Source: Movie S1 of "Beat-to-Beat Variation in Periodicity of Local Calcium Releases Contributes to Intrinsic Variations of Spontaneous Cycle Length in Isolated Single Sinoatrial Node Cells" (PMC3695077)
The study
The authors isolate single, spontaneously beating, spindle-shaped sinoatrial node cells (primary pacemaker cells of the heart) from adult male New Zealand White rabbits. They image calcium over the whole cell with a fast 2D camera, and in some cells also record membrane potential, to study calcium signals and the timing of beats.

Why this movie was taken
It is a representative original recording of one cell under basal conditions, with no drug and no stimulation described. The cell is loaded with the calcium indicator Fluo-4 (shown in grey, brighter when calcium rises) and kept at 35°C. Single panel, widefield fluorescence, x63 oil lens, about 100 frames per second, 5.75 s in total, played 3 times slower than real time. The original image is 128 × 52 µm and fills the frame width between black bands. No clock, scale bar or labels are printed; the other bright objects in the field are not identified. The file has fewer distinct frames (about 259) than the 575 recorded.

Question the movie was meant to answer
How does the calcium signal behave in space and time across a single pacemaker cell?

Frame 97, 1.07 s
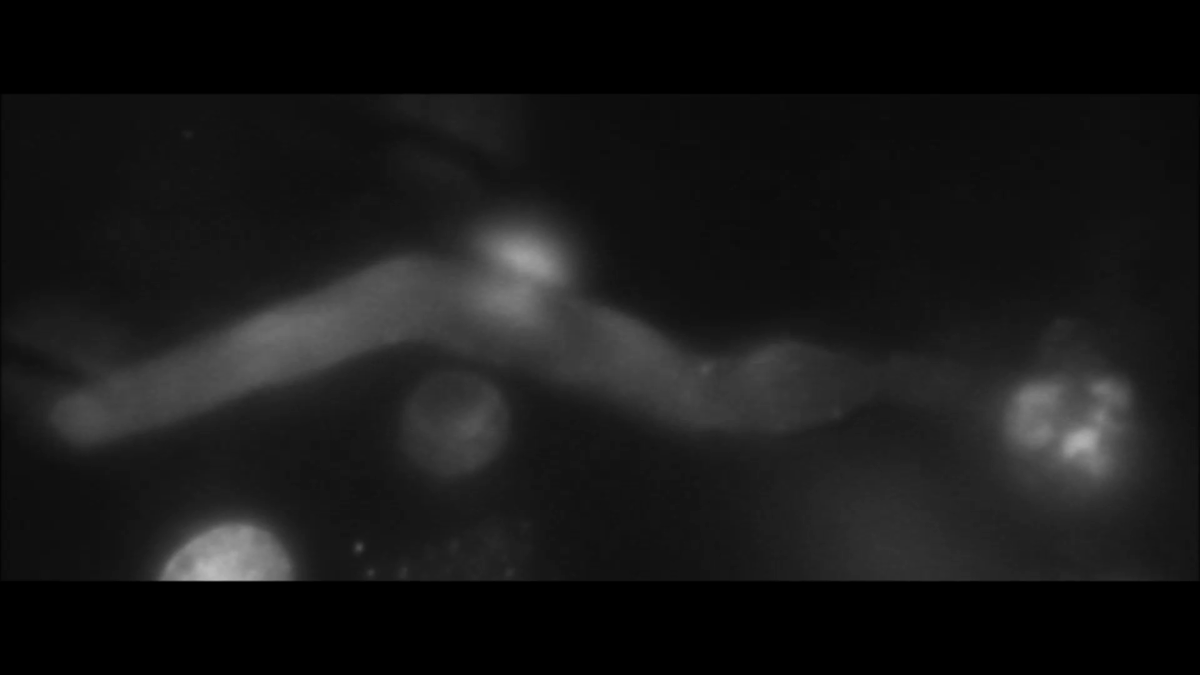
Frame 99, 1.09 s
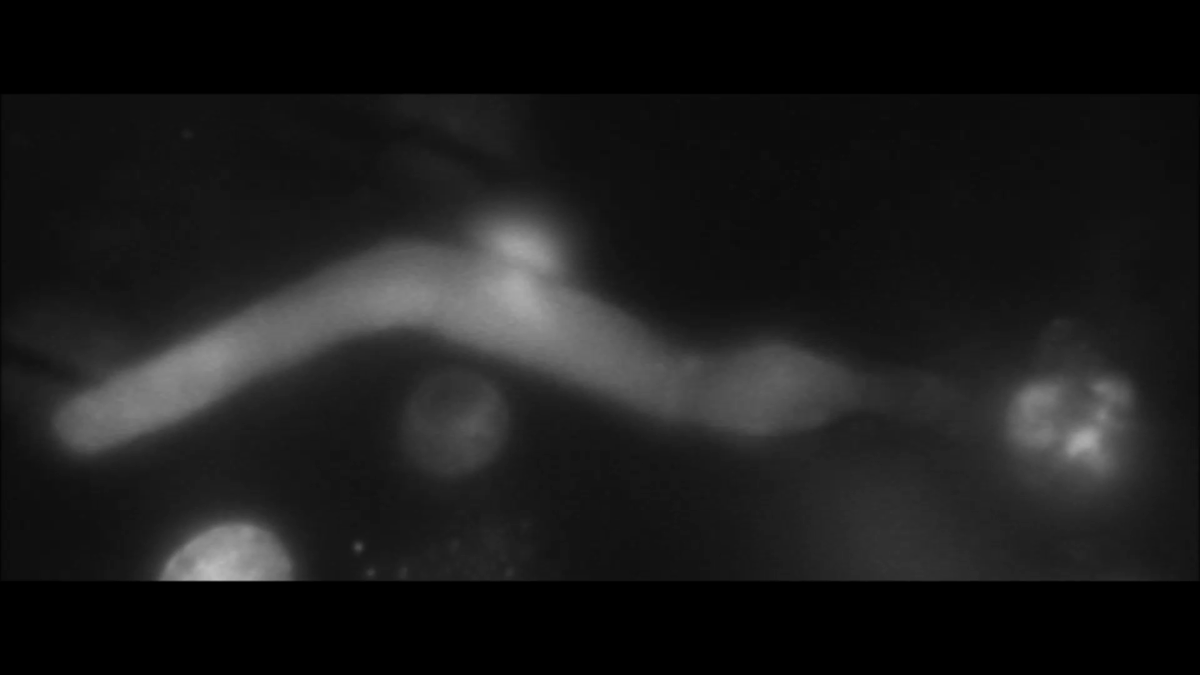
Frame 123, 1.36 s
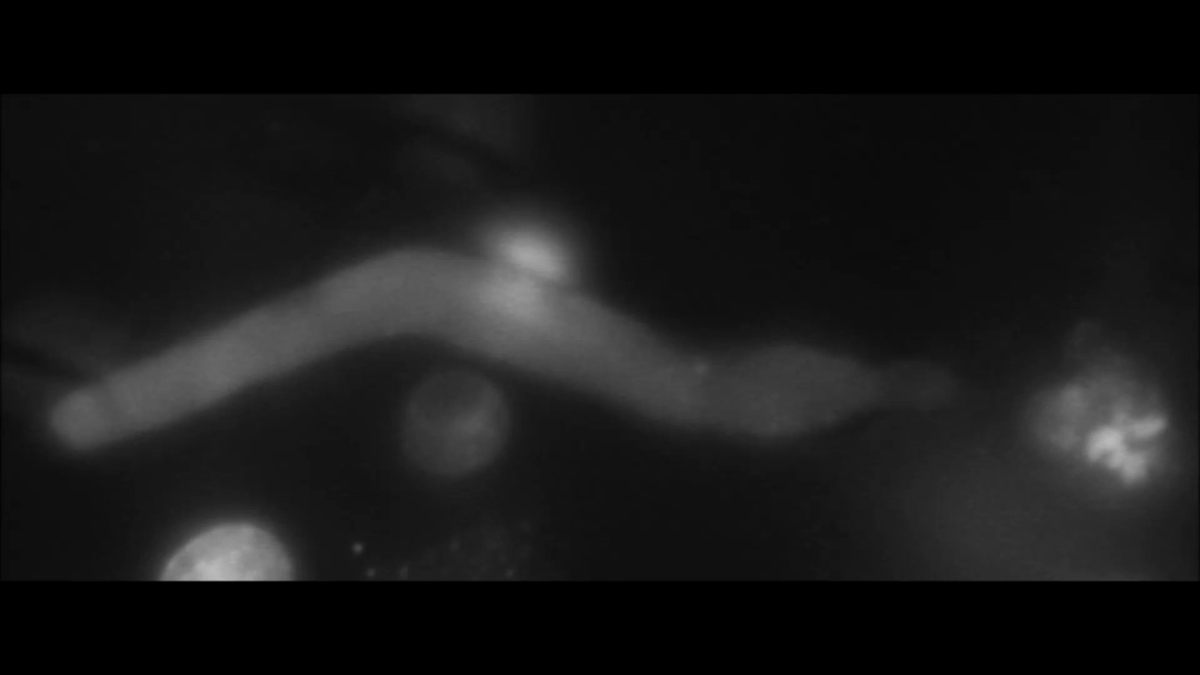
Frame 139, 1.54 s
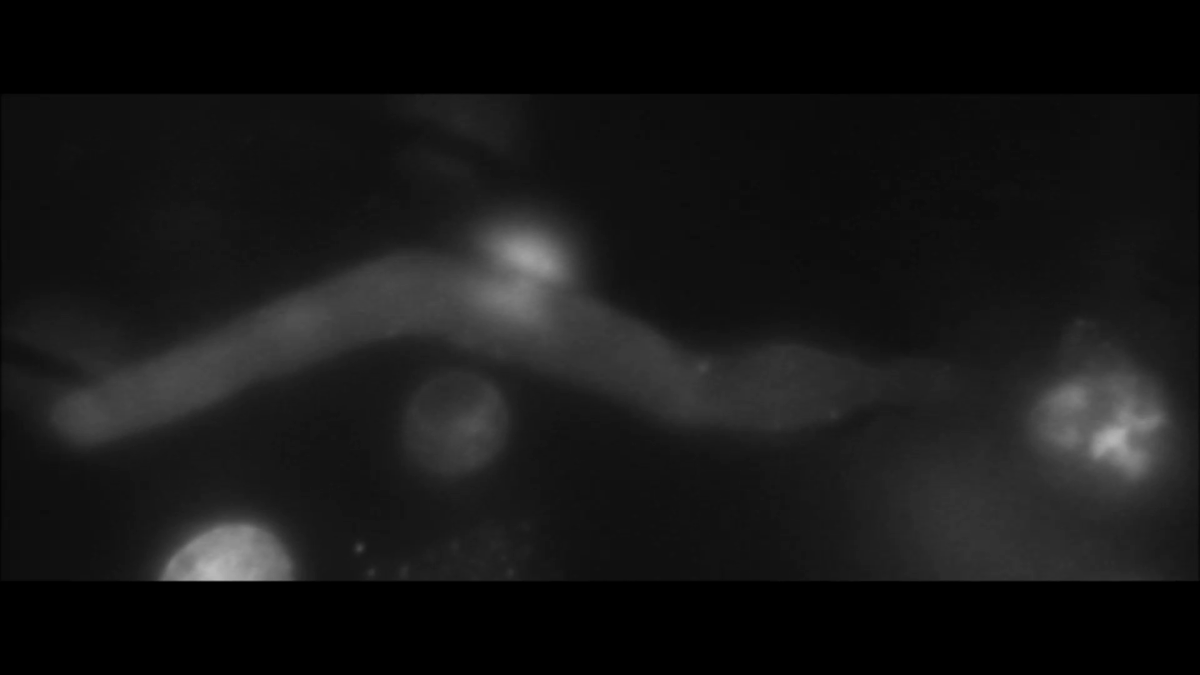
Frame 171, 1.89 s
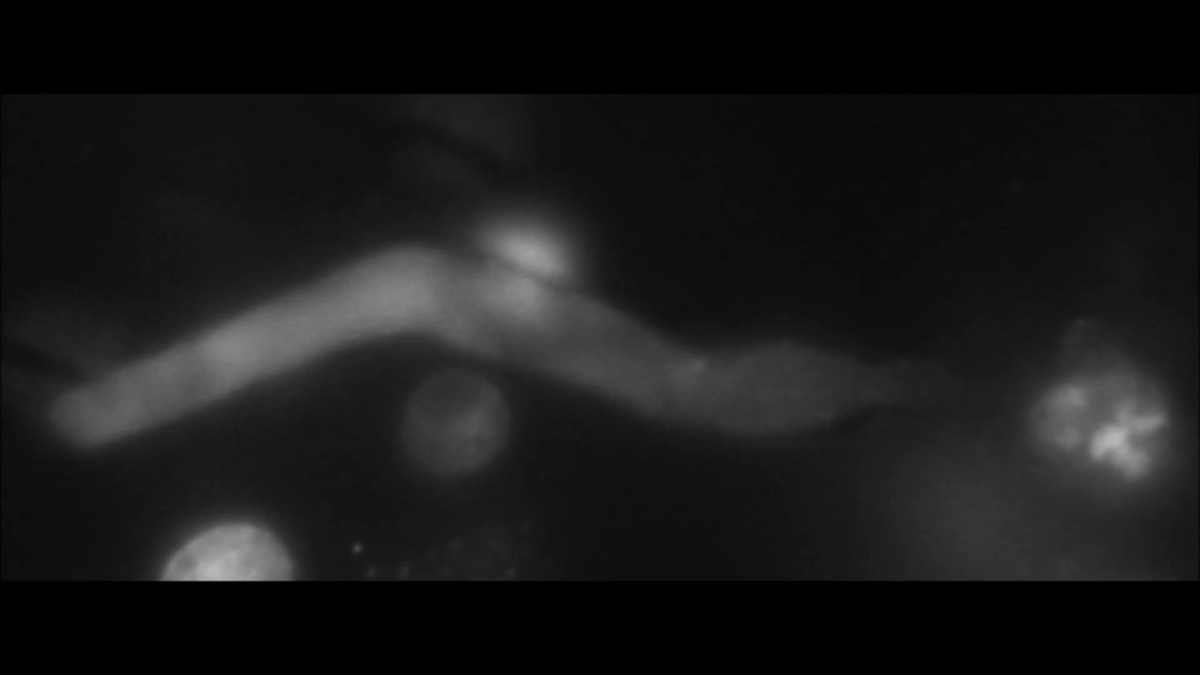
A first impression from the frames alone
Beats group in threes with a near-constant 0.81-0.82 s group period, then the grouping ends. Seen: large transients that follow a long interval rise at 1.08, 1.89, 2.71, 3.53 and 4.34 s, so each group of three lasts 0.81-0.82 s. Single intervals vary far more (about 0.22-0.32 s). The next member, expected near 5.15 s, is not set apart: the beat near 5.12 s comes with no long pause, and two short cycles (about 0.22-0.23 s) follow. Known: store load and release recovery carry memory from beat to beat. Inference: a slow variable such as store refilling or receptor recovery may build up and reset every third beat, giving a period-3 rhythm rather than random variability. A chance run in one cell remains possible. The clumped body's swings are almost gone by 2.5 s while the grouping continues, so its roughly 0.38 s movement is not the pacer.

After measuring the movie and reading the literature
One heart pacemaker cell beats in threes, briefly
In one isolated rabbit pacemaker cell, a long pause came after every third beat five times in a row, with calcium beat size and decay following the same cycle, before the pattern broke up; four other beat series (three of them from one cell) did not show it.

What could not be settled comes first. Whether this is a true three-beat cycle or noisy memory of the last two beats stays open: a two-back resampling model reaches the observed order in 15% of runs. The mechanism is untested, since this cell has no voltage or store-calcium record.

A pacemaker cell taken out of the heart keeps beating, but unevenly. The source paper ascribes this to chance in when small local calcium releases appear. In this one cell the unevenness has an order. I timed 21 whole-cell transients. Five times in a row, every third interval was long (302-319 ms), and no other among the first 17 exceeded 280 ms. Position in the group explains 73% of interval variance, against p=0.0003 for shuffled intervals after allowing for three periods. Transient size follows the cycle: large after the pause, then small, then middling. Three stretches of the cell agree. The sixth pause is weak: at 4.86 s a large beat comes without a pause and the pattern dissolves. The last five intervals are not predicted by the earlier ones, and the second half alone is borderline (corrected p=0.08).

Frame handling cannot explain it: no frames repeat, key frames recur every 30, and dropped frames cannot change transient size. The swinging body has another period and is nearly still after 2.4 s. An early disturbance could have triggered the episode.

The third transient of a group falls slowest, and slower fall goes with a longer next interval (rho=-0.82). That would suit recovery of calcium release or store load as the carrier. But once the cycle itself is removed the link weakens (rho=-0.44, p=0.056), and transient size does not predict the next interval. Decay may be a passenger. The first reader's slow variable that resets every third beat is one untested version, and group constancy needs no separate timer.

The rhythm is found in 1 of 3 cells tested. The second movie and three Fig 1 series, all from one cell, lack it, though planted 30 ms effects are detected. This cell's variability (11%) exceeds every cell in Table 1; without the pattern it is an ordinary 6%.

All source figures and supplements were viewed; none plots this cell's beat sequence. Guinea pig cells showed no interval correlation. Modelling produces alternating and higher-order cycle lengths. What remains new is a brief observed case of that kind. Minutes of beats from many cells, with voltage and store calcium, would decide it.

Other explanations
1. Noisy pacemaker with short memory (long tends to follow two shorts). For: two-back resampling p=0.154, so not excluded; lag-1 and lag-2 coefficients both -0.5. Against: linear version p=0.005; the resampler learns from this same record, so it carries some of the pattern in. ~35-40%; overlaps the best explanation.
2. Chance run of independent intervals. For: one movie, noticed after looking, ends, last five intervals unpredicted. Against: p=0.0003 corrected, size follows too. ~7%.
3. Frame dropping, repeats or splicing. Against: checks, and size changes. ~2%.
4. Mechanical drive by the swinging body. Period 0.34-0.38 s, under 0.5 px rms after 2.4 s while grouping lasts to about 4.6 s. Drive ~2%. The field-wide disturbance early on (0.14-0.25 s) as a trigger of the episode: not excluded, ~10%.
5. Two joined cells or two pacing regions. For: the transmitted-light image of this cell shows a swelling with a neck and a distal tip next to another body; first site varies. Against: all regions beat 1:1 with the same cycle, lags do not depend on group position (p 0.11-0.37), authors treat it as one cell. ~10%.
6. Light damage: paper says from about 12 s; record is 5.75 s, earlier exposure unknown. Low.

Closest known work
Nearest opened: PMC3923067 (passages), a mouse pacemaker-cell model in which cycle-length restitution gives alternating cycles, higher-order periodic patterns, skipped beats and memory. Same kind of dynamics, but simulated, under perturbed conditions, with experimental validation requested.
PMC4062511 (opened, passages): guinea pig cells, 158-beat series, no autocorrelation at lags 1-20; states agreement with Wilders and Jongsma in rabbit cells (1993, not opened). The opposite result.
PMC3695077 (opened): source; links LCR timing to cycle length, no beat order.
PMC4337365 (opened by keyword): review of dysrhythmic firing; nothing on grouped beating in the hits.
PMC3563653 (abstract only): release-channel refractoriness and alternans in a rabbit cardiomyocyte model.
LEFT AS NEW: an observed, short triplet episode in one isolated undrugged rabbit cell, with calcium size and decay following it. Ten searches found no experimental match; older closed literature was out of reach.

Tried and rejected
Periods 2, 4, 5 (none); period-3 in S2 intervals, S2 transient size and Fig 1 (none); phase-dependent lead between cell segments (none); size predicting the next interval (none); linear one- or two-back prediction (none); links between decay or size and interval after removing the cycle (weak, p 0.056-0.48); locking to the swinging body; repeated frames and key-frame rhythm; constant group length as a separate fact; first site of each beat as a phase marker (too variable).

